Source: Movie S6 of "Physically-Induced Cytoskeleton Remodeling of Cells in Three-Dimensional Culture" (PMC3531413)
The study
The authors grow chicken embryo fibroblasts in ring-shaped collagen tissue constructs for three days, mount the rings on a motorised stretcher over a confocal microscope, apply a rapid step stretch, hold the length fixed for 30 min, and film the actin cytoskeleton of single cells.

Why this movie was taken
It follows one cell held at a local stretch of 5% (about 10% of the whole construct); the same cell at 10% is in another movie. No drug treatment is mentioned. The stretch direction is vertical. Red is mCherry-LifeAct, which labels F-actin; only 5–10% of cells were transfected, so most neighbours are unseen. The paper describes filopodium-like protrusions, stress fibres and F-actin clumps in such cells. Single panel, 20X objective, collapsed confocal z-stacks. Stacks were taken every 5 min; the file has 7 frames. The paper says imaging after a stretch began about 2 min later; whether frame 1 precedes the stretch is not stated. No clock or scale bar is visible.

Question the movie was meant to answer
Do the cell's shape, protrusions and F-actin structures change while the tissue is held stretched, and if so, where and in which directions relative to the stretch?

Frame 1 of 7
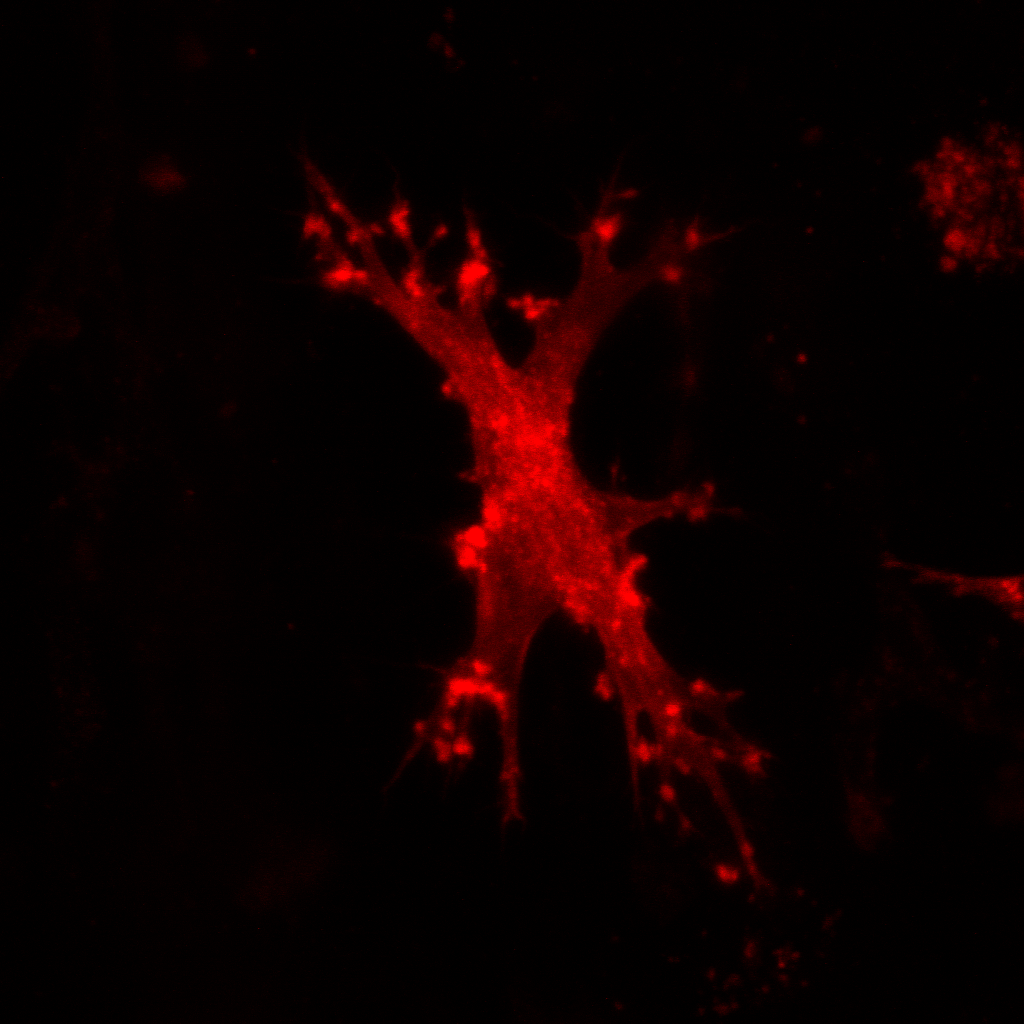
A chick embryo fibroblast sits in collagen that it and its mostly unlabelled neighbours have been pulling on for three days. Such cells normally grip fibrils through integrin adhesions, extend protrusions by polymerising actin and generate tension with myosin II, so a step stretch loads the matrix, the adhesions and the actin network together. The experiment asks whether the cell then reinforces, dismantles or redirects its F-actin while length is held.

LifeAct shows a branched cell already elongated roughly along the stretch axis, with two thick arms at each end and one short side arm nearly perpendicular to it. The arms split into fine, filopodium-like processes, so the cell is probably holding or probing fibrils in many directions, though collagen and adhesions are unlabelled. The strongest F-actin lies in clumps at the arm ends, on fine branches and along the flanks of the body. The body itself carries mottled signal with only faint streaks and no clear thick stress fibres, although collapsing the z-stack at 20X could hide thin ones.

The clumps could be actively assembling actin or remnants of a network disrupted by stretch. One frame cannot separate these, and it may fall before or minutes after the step, so it serves only as the starting reference.

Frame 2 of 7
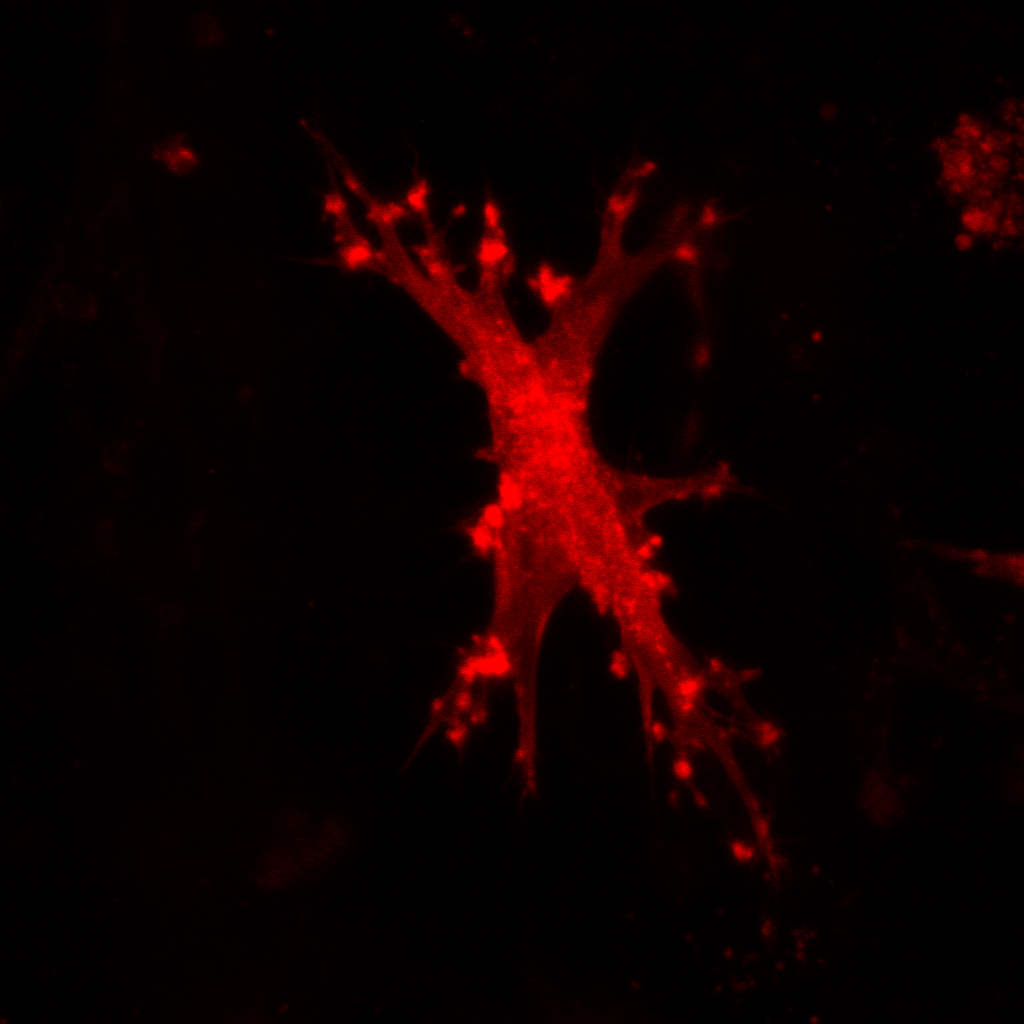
The fibroblast keeps its overall shape while remodelling F-actin locally within about 5 min. After allowing for a common drift of the field, the main arms and nearby debris keep their spacing along the stretch axis to within about 0.3%. A 5% step between these frames would have separated them visibly, so frame 1 was probably taken after the stretch.

LifeAct clumps change individually. The one between the upper arms becomes larger and denser, and the one at the fork of the lower arm opposite the side arm gathers from an arc into a compact mass. The elongated patch on the flank below the side arm breaks into smaller knobs. This mix suggests simultaneous local assembly and disassembly, and weakens the idea that the clumps are only inert debris from a torn network, although changes in depth could contribute.

The clearest protrusion change is the loss of a long, fine process that reached nearly across the stretch from the upper arm on the side-arm side toward its partner. Its actin core was probably disassembled or drawn in. A transverse process on the opposite upper arm brightens instead, so the cell is not simply shedding everything that points across the stretch. LifeAct rises by roughly a tenth to a sixth in body and arms alike, without clear new stress fibres.

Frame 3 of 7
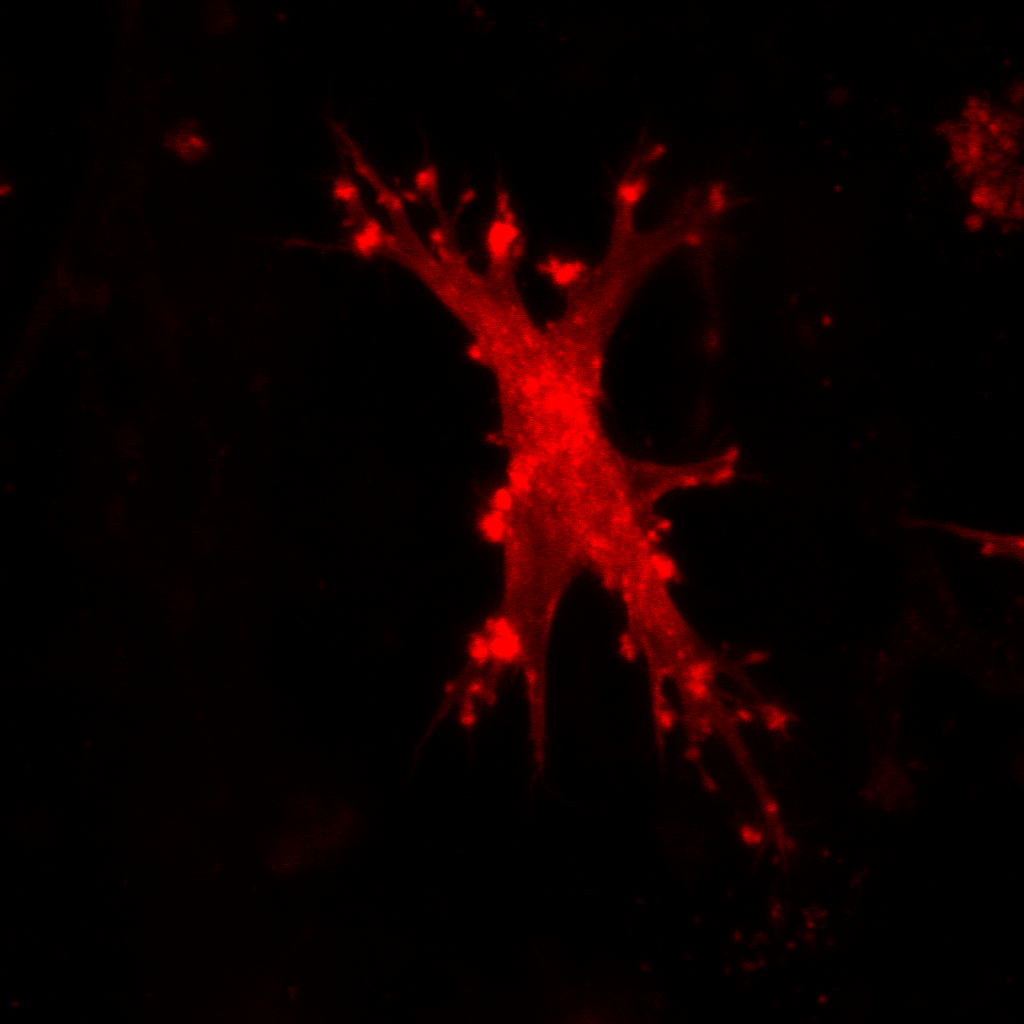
The fibroblast keeps turning over F-actin locally while its overall shape holds. Once the shared drift is removed, the arms and nearby debris keep their spacing to within about 1%, so neither clear further lengthening nor recoil is evident along the stretch axis.

Several LifeAct clumps become rounder and more compact: the lower one on the flank opposite the side arm, the large one at the fork of the lower arm on that same side, and one on the flank below the side arm. The clump on the short central process at the upper end grows, whereas the one between the upper arms, which had enlarged earlier, now shrinks. Growth there was therefore reversible, fitting ongoing assembly and disassembly, perhaps with actomyosin compacting some clumps, though myosin is unseen.

Fine processes pointing across the stretch are being lost at several sites: those on the flank and on the lower arm opposite the side arm fade, and the filament beyond the side arm's tip shortens. The transverse process on the upper arm opposite the side arm still brightens, and the outermost, oblique process of that arm shortens. Losses thus lean toward the transverse direction, but with an exception, and the mottled body forms no clear stress fibres.

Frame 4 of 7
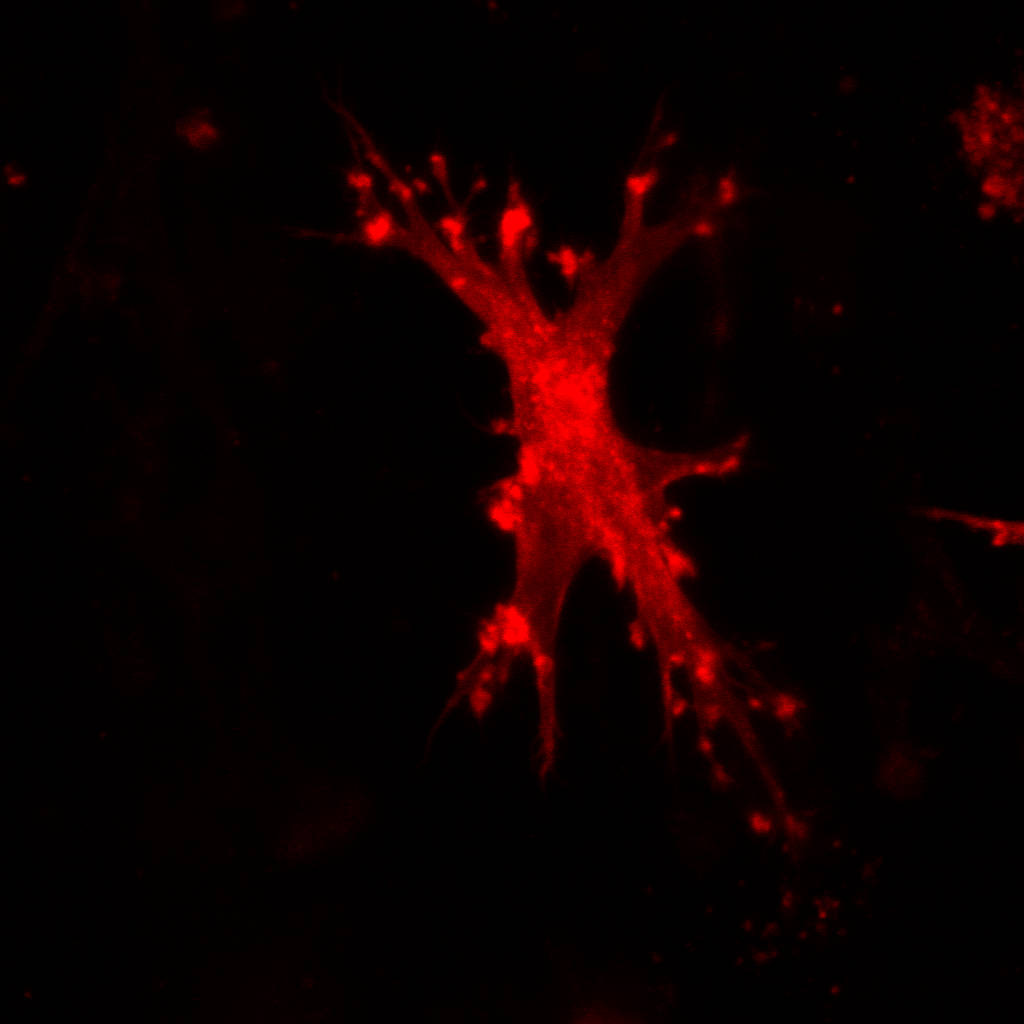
The fibroblast continues to rebuild F-actin at its edges without clear lengthening or recoil along the stretch. Across the stretch, its branches have drawn slightly together, by about 1% since frame 1, while debris outside the cell has not closed up. This fits a weak inward pull by the cell, though it is near the limit of what these frames resolve.

Two clumps that had rounded up now loosen: the pair on the flank opposite the side arm becomes ragged and fringed, and the one below the side arm spreads. Compaction was therefore temporary, which argues against one-way collapse of torn actin. Elsewhere LifeAct builds up in a knob along the cleft between the lower arms and in a clump at the base of a branch on the upper arm opposite the side arm; local polymerisation probably contributes, though inflow of existing filaments is possible.

A fine process above the upper arm on the side-arm side lengthens roughly along the stretch, regaining about its frame 1 reach. Meanwhile a nearly transverse process on the lower arm of that side fades, and the filament beyond the side arm's tip is almost gone. These are few and depth changes could affect them, but together they fit the preferential loss of transverse processes. The body shows faint lengthwise texture but no distinct stress fibres.

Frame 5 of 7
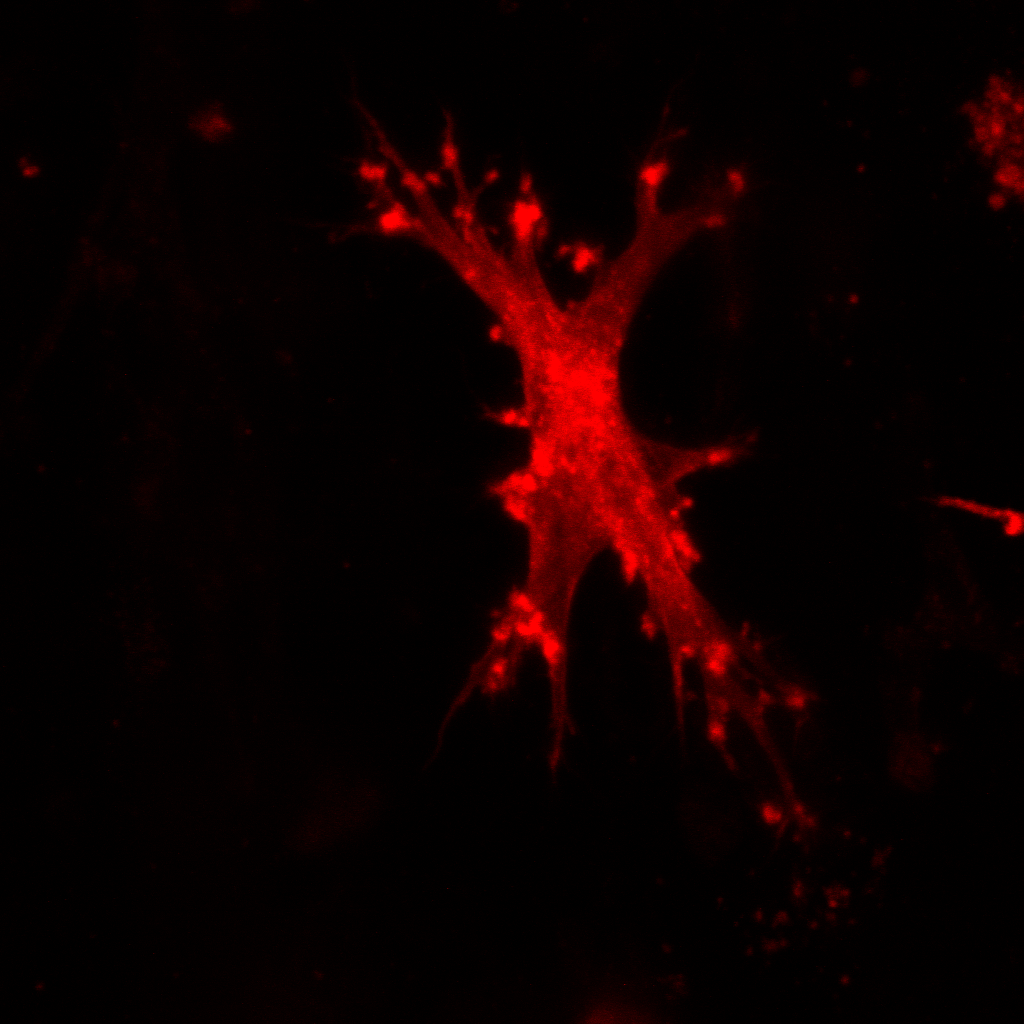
The fibroblast is still breaking up and rebuilding F-actin site by site while its length holds. The dense clump on the lower arm opposite the side arm breaks into several knobs, and signal builds up beside it at the base of the inner process. This could reflect actin flowing between neighbouring sites, or disassembly in one and assembly in the other; LifeAct intensity cannot separate these.

On the side arm, the two knobs at the forked tip give way to one clump nearer the body, and the tip dims. This fits inward actin flow, perhaps driven by myosin, with weakening of that transverse tip.

Protrusions remain mixed in direction. On the upper arm opposite the side arm, a fine process extends beyond a clump, roughly along the stretch, and the transverse process that had brightened earlier now fades. Yet a small transverse spike on the flank below that arm becomes more prominent, so no axial bias is established. The body remains mottled, without clear stress fibres.

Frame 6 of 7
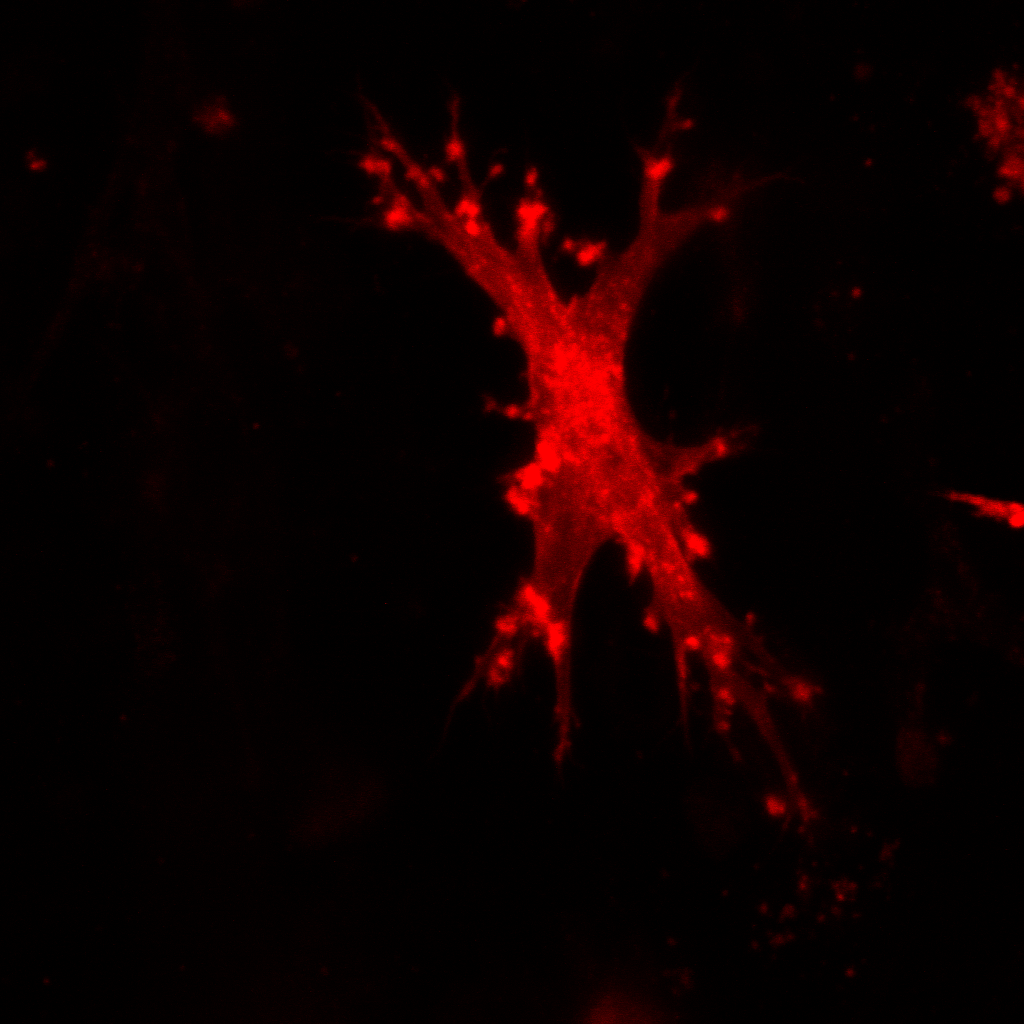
The fibroblast again compacts actin at sites that had earlier loosened. Its arms keep their spacing along the stretch to within 1–2%, but across the stretch the branches now lie about 2% closer together than in frame 1, whereas debris outside has not closed up. The ragged cluster on the flank opposite the side arm gathers into rounded lobes, and the elongated patch below the side arm becomes one dense knob. Repeated compaction and loosening suggests that these sites cycle, perhaps through alternating polymerisation, myosin-driven gathering and disassembly, rather than settling after the stretch.

On the upper arm of the side-arm side, the distal clump on the lateral branch fades where a fine process now reaches outward, nearly across the stretch, while the knob behind it becomes rounder and brighter. Actin was probably redistributed between them, though depth changes could contribute. The axial process on the same arm also strengthens, whereas the outer process of the opposite lower arm dims and seems shorter. Protrusions therefore remain active in several directions.

The side-arm clump shrinks, so actin is not steadily accumulating there. Faint lengthwise streaks run along the body and arms, but thick stress fibres remain absent.

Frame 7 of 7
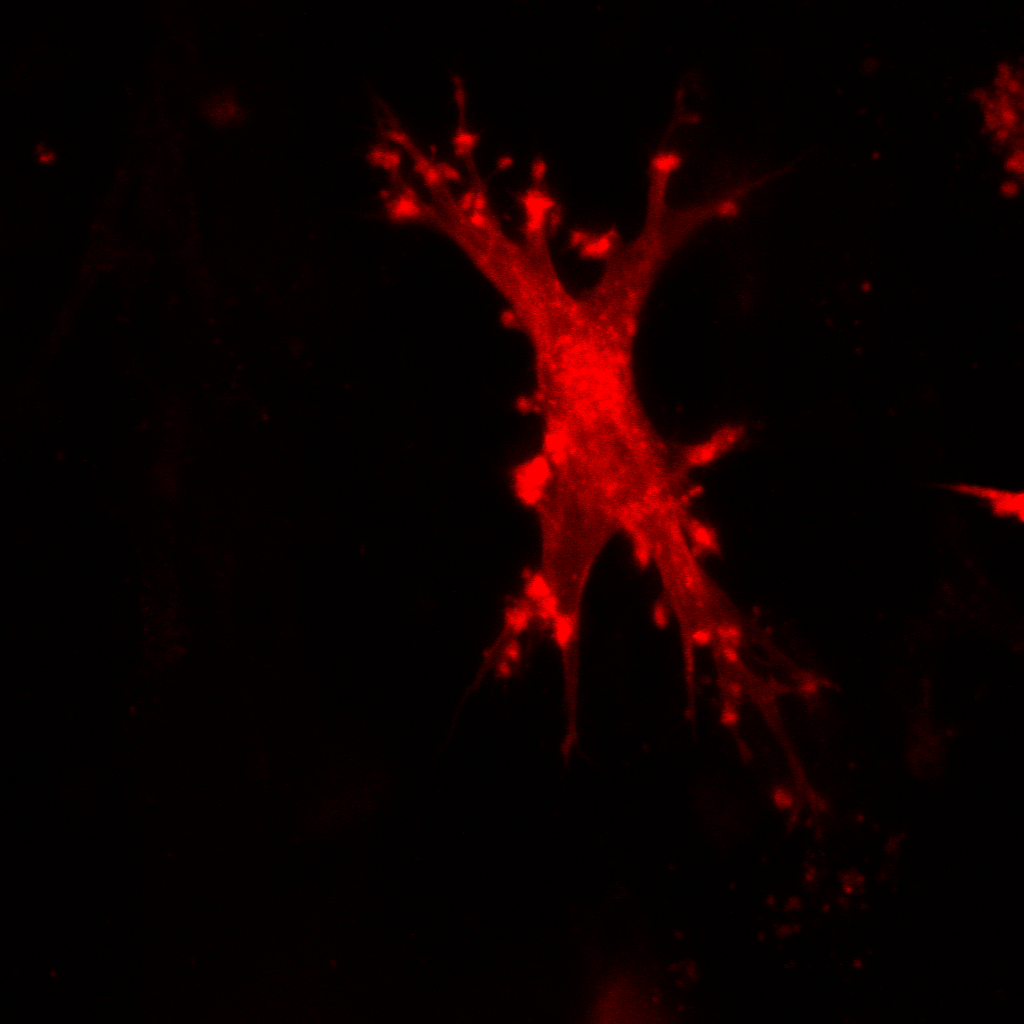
The fibroblast ends the series still redistributing F-actin at its edges. On the flank opposite the side arm, the separate lobes merge into a larger, compact mass, while the transverse spike just above shortens to a knob. Its actin was probably disassembled or drawn inward, though tilting out of focus is possible.

The side arm regains LifeAct near its base, not at its tip: an elongated patch fills its inner part, lying obliquely at about 30° from the perpendicular to the stretch, while the outer tip stays dim. Renewed polymerisation or inward actin flow could both produce this. The knob below becomes less compact again. On the upper arm of the side-arm side, the fine process extends farther outward, obliquely to the stretch.

Over about 30 min, the movie therefore shows reversible local remodelling without thick stress-fibre assembly. The branches draw together by only about 2% across the stretch and 1–2% along it, well short of whole-cell retraction. Most fine processes that were lost pointed across the stretch and the clearest gains run along it, a tentative axial lean in one cell. Because a pre-stretch reference is probably missing, it cannot show whether the stretch caused this turnover or whether it was already under way.

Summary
Fibroblasts in collagen resist stretch through linked matrix, integrin adhesions and actomyosin, while actin turnover lets them redistribute load and renew protrusions. Only F-actin is visible here. Counting from frame 1, probably already after the stretch, the cell kept its branched shape for 30 min. Its branches drew together gradually, by about 2% across the stretch and 1–2% along it, while debris outside held its spacing to within about 0.5%.

Its edge actin was much less stable. The flank cluster opposite the side arm rounded by 10 min, became ragged at 15, and re-formed lobes at 25 that merged by 30. The clump at the fork of the lower arm on that side consolidated by 10 min and broke up by 20. The side arm's forked tip gave way to actin nearer the body at 20 min. That actin shrank at 25, then returned at 30 as an elongated, oblique patch near the arm's base.

Local polymerisation, disassembly and actomyosin flow probably all contribute. The body stayed mottled, with faint lengthwise streaks but no thick stress fibres.

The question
The movie answers this partly. F-actin and protrusions change at the arms, flanks and side arm, while overall shape nearly holds (frames 1–7).

Direction leans tentatively toward the stretch axis. Fine transverse processes are lost from the side-arm-side upper arm (frame 2), the opposite lower arm (2–3), the side arm's tip (3–5) and the side-arm-side lower arm (4–6). A process on the upper arm opposite the side arm lengthens along the stretch (5–7). Exceptions matter: a transverse process on that arm brightens before fading (2–7), a transverse flank spike grows and shrinks (4–7), and the side-arm-side upper arm extends an oblique process (6–7), roughly regaining its frame 1 reach.

In Movie S1 of the same study, landmarks separate by about 5% along the stretch between its first two frames; no such step occurs here. An unstretched cell in Movie S2 also remodels protrusions and clumps, so turnover alone is not evidence of a stretch response. With one cell and no confirmed pre-stretch frame of it, neither a directional response nor stretch as its cause is established.

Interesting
First, actin clumps reshape repeatedly at nearly fixed sites, notably the flank cluster (frames 3, 4, 6, 7). These may be adhesion-anchored actin hubs or blebbing regions. I am confident that the sites persist, but unsure what they are. Blebs often retract within 1–2 min [PMC4632591], so 5-min sampling could miss them. Imaging every few seconds with membrane and paxillin markers, with and without blebbistatin, would help.

Second, the side arm's bright actin draws back toward the body and tilts toward the stretch axis between frames 4 and 7, while the branches on that side edge inward. Transverse adhesions might be weakening, cell tension rising or the local matrix shifting. Confidence is moderate for the movement and low for the cause. Collagen reflection imaging and bead tracking, with unstretched controls, could separate these.

Third, the clump between the upper arms looks almost detached yet persists and changes shape throughout. It may sit on a thin, out-of-plane stalk or be a shed fragment. Confidence is low. High-resolution membrane imaging and photobleaching would test for continuity and actin exchange.

